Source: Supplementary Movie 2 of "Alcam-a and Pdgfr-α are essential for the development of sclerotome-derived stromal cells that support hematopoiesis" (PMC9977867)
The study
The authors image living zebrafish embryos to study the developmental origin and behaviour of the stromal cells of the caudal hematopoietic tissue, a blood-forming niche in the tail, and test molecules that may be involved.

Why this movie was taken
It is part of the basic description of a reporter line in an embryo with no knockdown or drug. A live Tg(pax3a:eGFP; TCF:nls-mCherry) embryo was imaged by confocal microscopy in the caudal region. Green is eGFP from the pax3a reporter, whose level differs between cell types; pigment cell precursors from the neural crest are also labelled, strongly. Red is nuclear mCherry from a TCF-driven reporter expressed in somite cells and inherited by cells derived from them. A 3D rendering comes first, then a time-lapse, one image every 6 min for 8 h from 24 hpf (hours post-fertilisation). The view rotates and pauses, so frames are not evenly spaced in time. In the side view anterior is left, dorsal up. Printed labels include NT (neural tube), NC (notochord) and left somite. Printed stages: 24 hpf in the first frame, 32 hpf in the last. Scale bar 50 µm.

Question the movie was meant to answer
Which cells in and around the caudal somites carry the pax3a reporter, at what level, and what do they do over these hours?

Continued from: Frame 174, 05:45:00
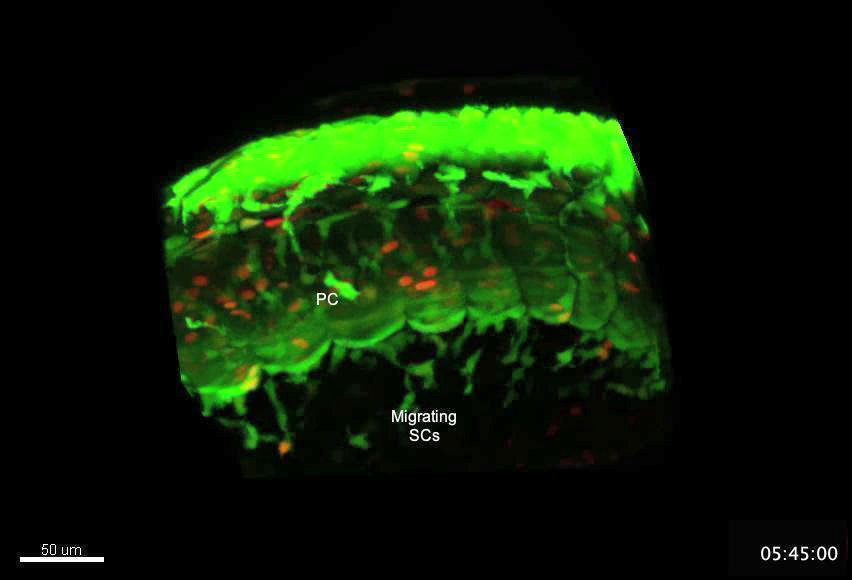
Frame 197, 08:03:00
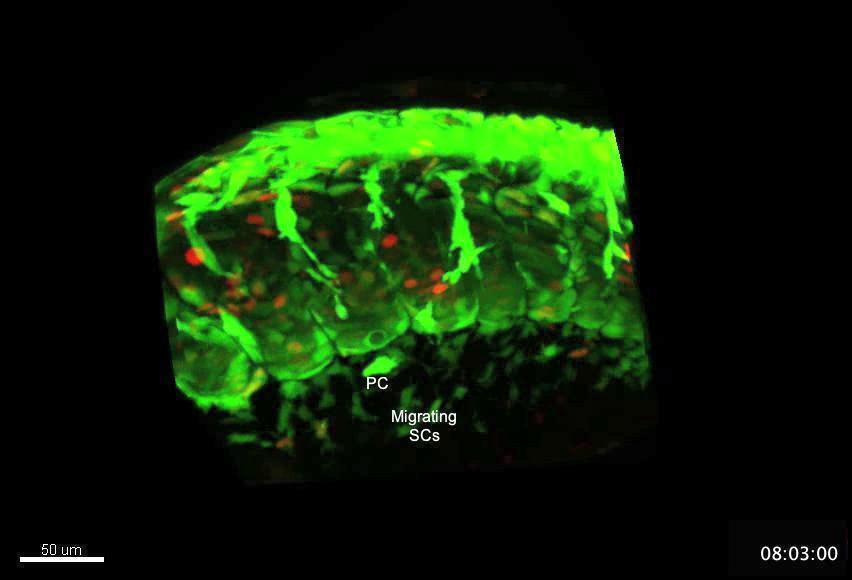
Two migrations now overlap in the future niche. Somite-derived stromal precursors (SCs) disperse there: the stalks and branched groups of 05:45 give way to many small, irregular, mostly separate cells. Continued exit probably supplies them, though division could contribute and no mitosis is resolved. The double-labelled nucleus seen to emigrate earlier loses about half its mCherry signal but barely moves, so that cell has probably begun to settle, while the first somite's mixed-signal nuclei remain at the margin.

Meanwhile, strongly eGFP-positive pigment precursors leave the neural tube region as elongated streams at roughly somite spacing. From about 06:30 they lengthen, and some span over 50 µm by 08:03, as expected for neural crest. The mid-somite PC resolves into two bodies of similar size around 06:30, either two cells that had been touching or a pair from a division. One stays mid-somite and later lines up with the second somite's stream. The other probably enters the groove between the third and fourth somites, squeezes through near 07:20 and lies beneath the border by 07:39. It covers about 50 µm between 07:03 and 07:45, roughly three times faster than the tracked stromal precursor, then pauses and draws back toward the border. A somite boundary may offer an easier passage. A third PC detaches farther posteriorly around 07:00, heads anteriorly and ventrally, and joins the tip of the fourth somite's stream by about 07:33. Streams can therefore gain cells from neighbours as well as from above.

The niche receives cells of two origins. Most SCs stay dimmer, so reporter level combined with tracked route separates them better than final position.

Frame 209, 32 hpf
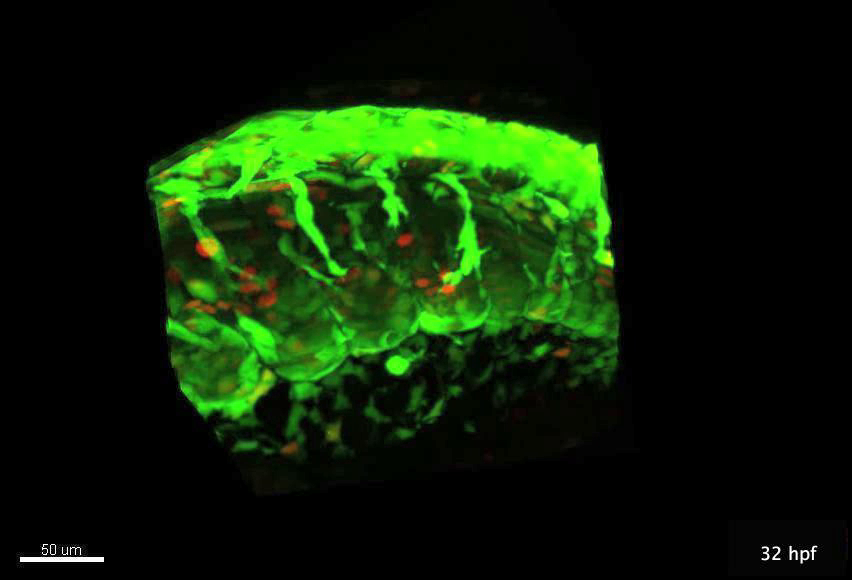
The pigment precursors change shape once as the time-lapse ends; after that the embryo is held at 32 hpf and only turned. The PC below the somites goes from elongated to nearly round, so it has probably retracted its protrusions. It could be pausing or rounding up to divide, but no division follows. In the second somite's stream, the thin tether and its droplet-like tip disappear, leaving a shorter, thicker strand. This suggests that these cells explore by extending and withdrawing processes, so the lengths I gave partly reflected transient reach.

The turn shows the bright mCherry nucleus beside the most anterior stream yellowing as the two line up, so that mixing is mostly overlap. Dimmer strands also separate from the second and third streams. Their eGFP is closer to that of the stromal precursors, so they may be ventral sclerotome cells that have moved dorsally around the notochord, or deeper crest cells dimmed by the overlying tissue.

Stromal precursors remain dimmer and branched, spread as a loose mesh around dark spaces. These spaces may hold unlabelled endothelial cells of the forming vein plexus, where stroma and vessels would build the niche together.

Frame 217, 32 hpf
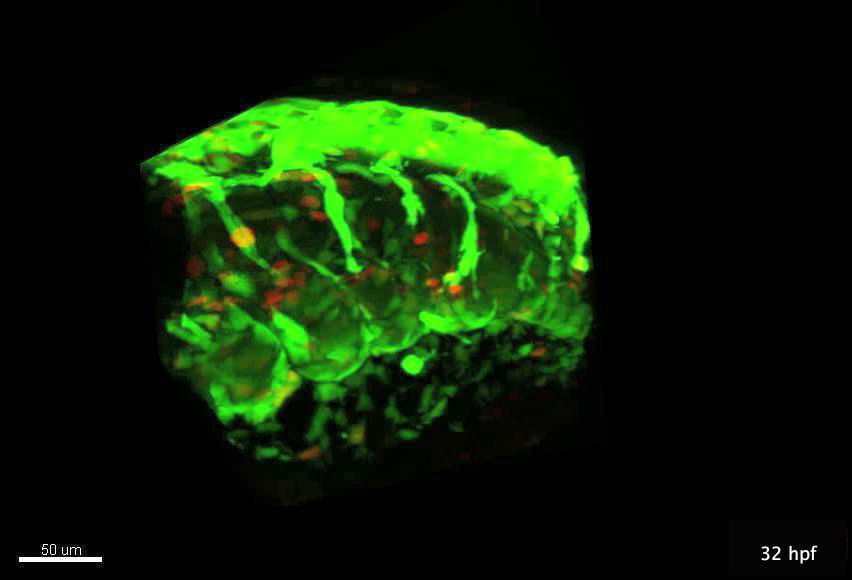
The embryo is still held at 32 hpf and only turned, so no cell moves, but the new angle tests where the migrating cells lie. The PC below the somites keeps a nearly circular outline, which supports real rounding over an elongated cell seen end-on.

The dim strands either side of the second somite's bright stream shift much less than that stream; one now passes almost behind it. These cells therefore lie deeper, perhaps beside the notochord or on the embryo's other side, whether they are crest or sclerotome. The mCherry nucleus slides fully over the anterior strand and looks double-labelled throughout, confirming that overlap can mimic double labelling there.

In the niche, by contrast, a few ventral cells keep their mixed signal, as expected for somite-derived stroma. Their dimmer eGFP-positive neighbours remain loosely spaced around dark gaps, consistent with a mesh around unlabelled vessels, though no vessel marker shows this.

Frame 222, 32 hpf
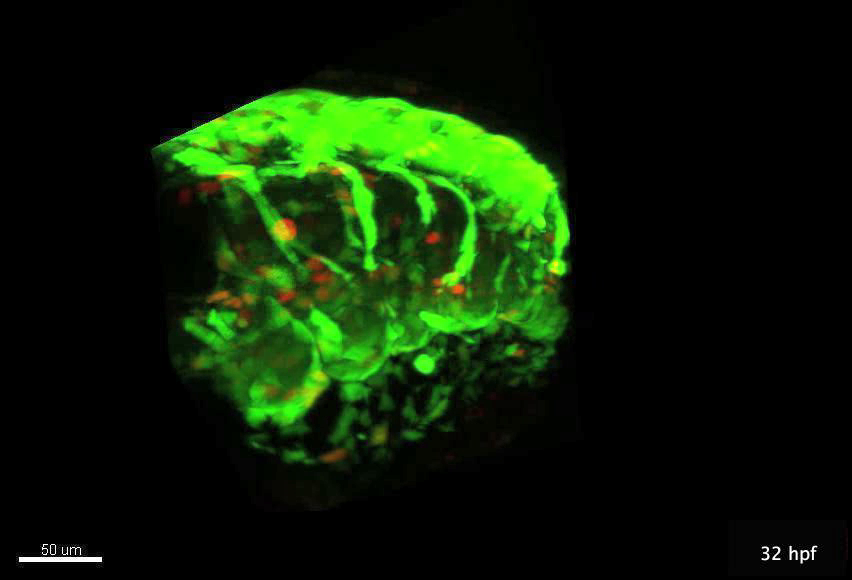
No cell moves, because the embryo is still held at 32 hpf and only turned, but the angle sharpens which cells are truly double-labelled. The mCherry nucleus that looked double-labelled throughout over the most anterior crest strand now shows an mCherry-only crescent on its posterior side. It is sliding off the strand's line of sight, so it probably belongs to a separate cell at another depth. By contrast, the mixed signal persists in two cells of the ventral niche and at the anterior somite's ventral-posterior corner, which favours somite-derived cells with pax3a-reporter activity.

The dim strand behind the most anterior stream shifts much less than that stream and now nearly meets it, so it lies well medial to it; this places the cells but does not say whether they are crest or sclerotome.

With the cut face turning into view, the anterior somite shows eGFP as a bright ventral rim around a dim core. This makes the rim less likely to be a depth effect and fits progenitors surrounding differentiating muscle. The PC stays round, and the stromal precursors remain dimmer and loosely spaced.

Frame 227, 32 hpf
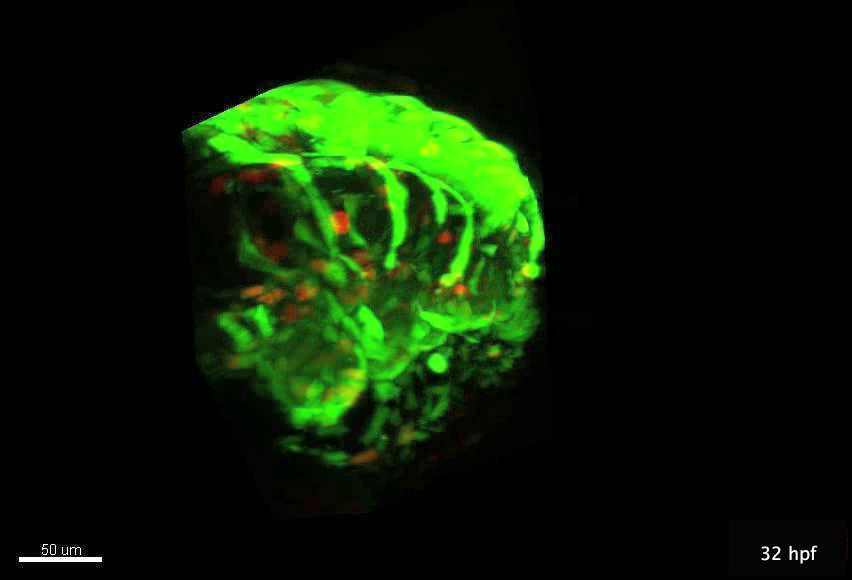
No cell moves, because the embryo is still held at 32 hpf and only turned, but the new angle helps separate cells on different paths. The dim strand that lay almost behind the second somite's bright stream now stands clear on its anterior side, with an apparent gap of roughly 20 µm. This strengthens the case for a different depth, close to the notochord or on the embryo's opposite side. It could be crest descending there, or sclerotome cells wrapping the notochord. The nucleus beside the most anterior strand becomes mostly mCherry-only, supporting a separate cell rather than one carrying both reporters.

Several notochord-level nuclei now look more double-labelled as dim eGFP-positive tissue lines up with them, so that mixing is probably overlap. The two ventral niche cells keep their mixed signal, making somite origin more convincing for them.

The anterior somite keeps its bright ventral rim and dim core. Below it, elongated stromal precursors form a thin row across a dark gap, possibly beside unlabelled vessels. The PC remains round.

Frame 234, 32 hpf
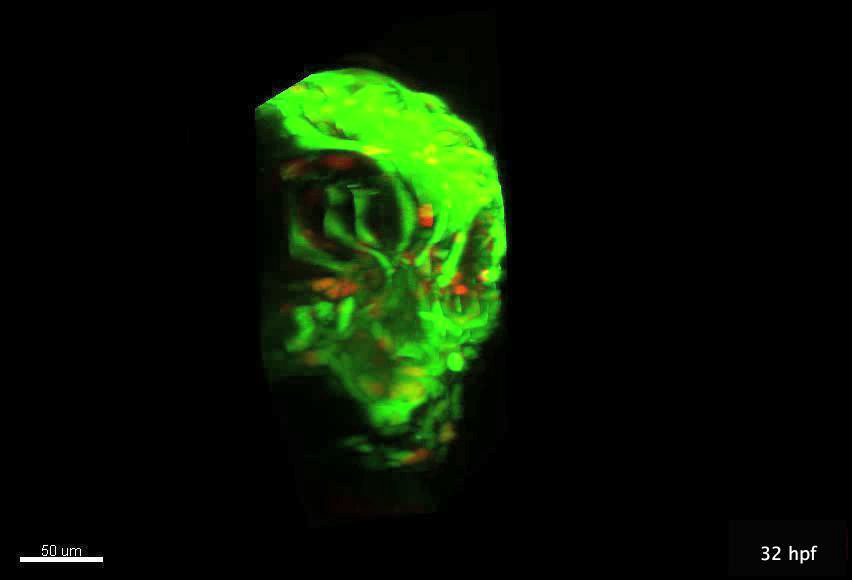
Dim eGFP-positive cells appear to wrap the notochord, although no cell moves because the embryo is only being turned toward a cross-section. Beneath the neural tube the notochord stands out as a dark oval. The most anterior stream, brighter than these cells, curves along its outer side, as expected for crest on the medial pathway. The dimmer strands fan out across the oval and along its far edge, and some converge below it, so they probably lie on its far side, seen through the unlabelled notochord. Their eGFP is close to that of the stromal precursors. This fits sclerotome cells, known in zebrafish to leave the ventral somite and surround the notochord in a segmental pattern (PMC6235400), as well as far-side crest streams weakened by depth. The mCherry nucleus stays separate until the second stream overlaps it.

Compared with the similar view at 24 hpf, the anterior somite keeps a bright, mixed-signal ventral tip around a dim core, but the niche beneath is no longer empty. Elongated eGFP-positive cells, one with mixed signal, form a row extending toward the midline. They are probably stromal precursors settling around the future caudal vein, which is unlabelled.

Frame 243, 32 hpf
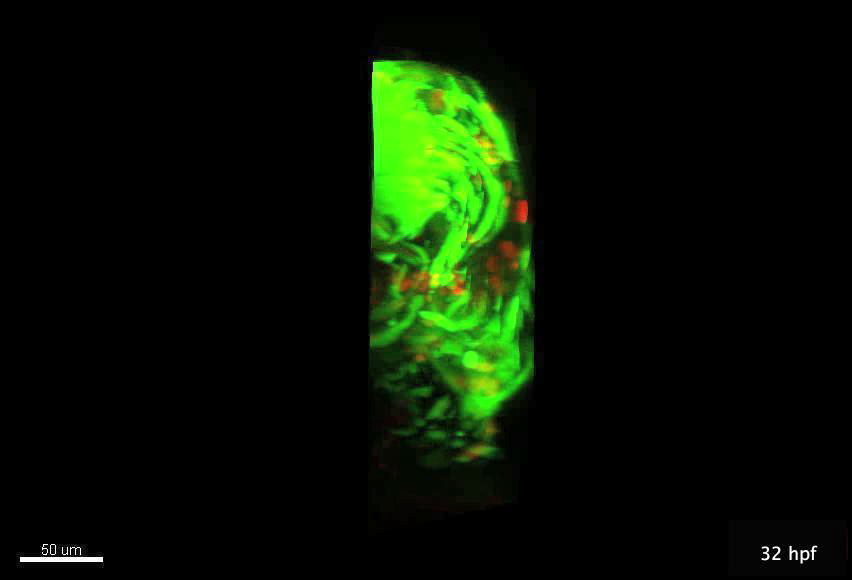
No cell moves, because the embryo is still held at 32 hpf and only turned close to end-on, but this angle separates the migrating cells by depth. The strongly eGFP-positive crest streams now curve around the outer flank of the neural tube, while mCherry nuclei in low-eGFP somite tissue, probably differentiating muscle, lie lateral to them. This layering strengthens the case that crest descends by the medial pathway, between neural tube and somite. Farther out is a thin eGFP-positive rim, which could be dermomyotome-like progenitors. However, its outer edge is almost straight where the 24 hpf cross-section was indented, so the imaged block may end just inside the somite surface. The round PC lies roughly 35 µm medial to that edge, which suits a medial route better than one over the somite surface.

In the niche, the stromal precursors I described as a thin row resolve into a loose scatter from the somite tip toward the midline, so the row was partly a viewing effect. They have probably spread medially as well as ventrally, leaving gaps where unlabelled vessels could lie. Bright neural tissue now covers most of the notochord, so the dim strands around it are not tested further.

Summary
Caudal somites divide their cells between muscle, persistent progenitors and migrating mesenchyme, while neural crest sends pigment precursors through the same tissue. At 24 hpf, pax3a-reporter eGFP is strongest in the neural tube and crest, moderate in the ventral somite lobes and low in the mCherry-rich centre. The future niche is nearly empty of eGFP-positive cells, with one convincing process reaching toward it. The third and fourth somites extend fine processes by about 00:40 into the time-lapse, the second after 01:00 and a posterior somite near 02:00, ahead of the fifth. That posterior somite releases the first clearly detached cell by about 03:20. One mixed-signal cell moves about 45 µm in a little over 2 h, then stays in place. By 08:03 dimmer, mostly separate stromal precursors are scattered through the niche. Meanwhile crest streams lengthen from about 06:30. A mid-somite pigment precursor resolves into two bodies; one stays, while the other probably passes between somites near 07:20, moves about three times faster than the tracked stromal cell, then rounds up as the time-lapse ends. At 32 hpf the stromal precursors surround dark gaps that may hold unlabelled vessels, a bright ventral rim encloses the dim core of the clearest somites, and dim eGFP-positive strands lie around the notochord.

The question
Neural tube and crest-like pigment precursors carry the highest reporter level, ventral somite cells a moderate level, and the somite centre little. Ventral somite cells extend processes, leave and disperse through the niche; pigment precursors descend in segmental streams, and at least one enters the niche. The movie answers this clearly for levels and overall behaviour: the 24 hpf views show the baseline, 02:39 to 08:03 the exit, and 32 hpf the outcome. It answers origin only partly. One tracked mixed-signal cell directly supports somite origin, and other work also derives tail stromal cells from ventral sclerotome (PMC12425304), but overlap can mimic double labelling and most niche cells were not traced. The dim strands beside the notochord are not identified either: their level fits sclerotome, but deep crest could look the same. Stromal function is not tested.

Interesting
First, somites do not release cells in strict age order: the third and fourth start before the second, and a posterior somite overtakes the fifth. A somite-age timer may set a broad window, with local cues deciding which somite acts first. I am confident of these exceptions, though this is one embryo, but not of their cause. Transplanting somites to a different axial level, or tracking all exits across embryos, would test this.

Second, some double-labelled nuclei stay at the ventral margin while somites without them at the base send out cells. Neighbouring cells with similar labels may therefore differ in fate, or exit later. I am moderately confident; photoconverting single ventral cells and following them for days would tell, with muscle and stromal markers.

Third, pigment precursors regroup on the way: one of two touching bodies probably crosses at a groove between somites and becomes round, while another precursor leaves its own path to join a neighbouring stream. Boundaries may offer an easy passage, and rounding could mean pausing or approaching division. Confidence is moderate for the movements and low for the causes, as each is a single case. Crest-specific, nuclear and membrane markers, with longer imaging and disrupted somite boundaries, would test both ideas.

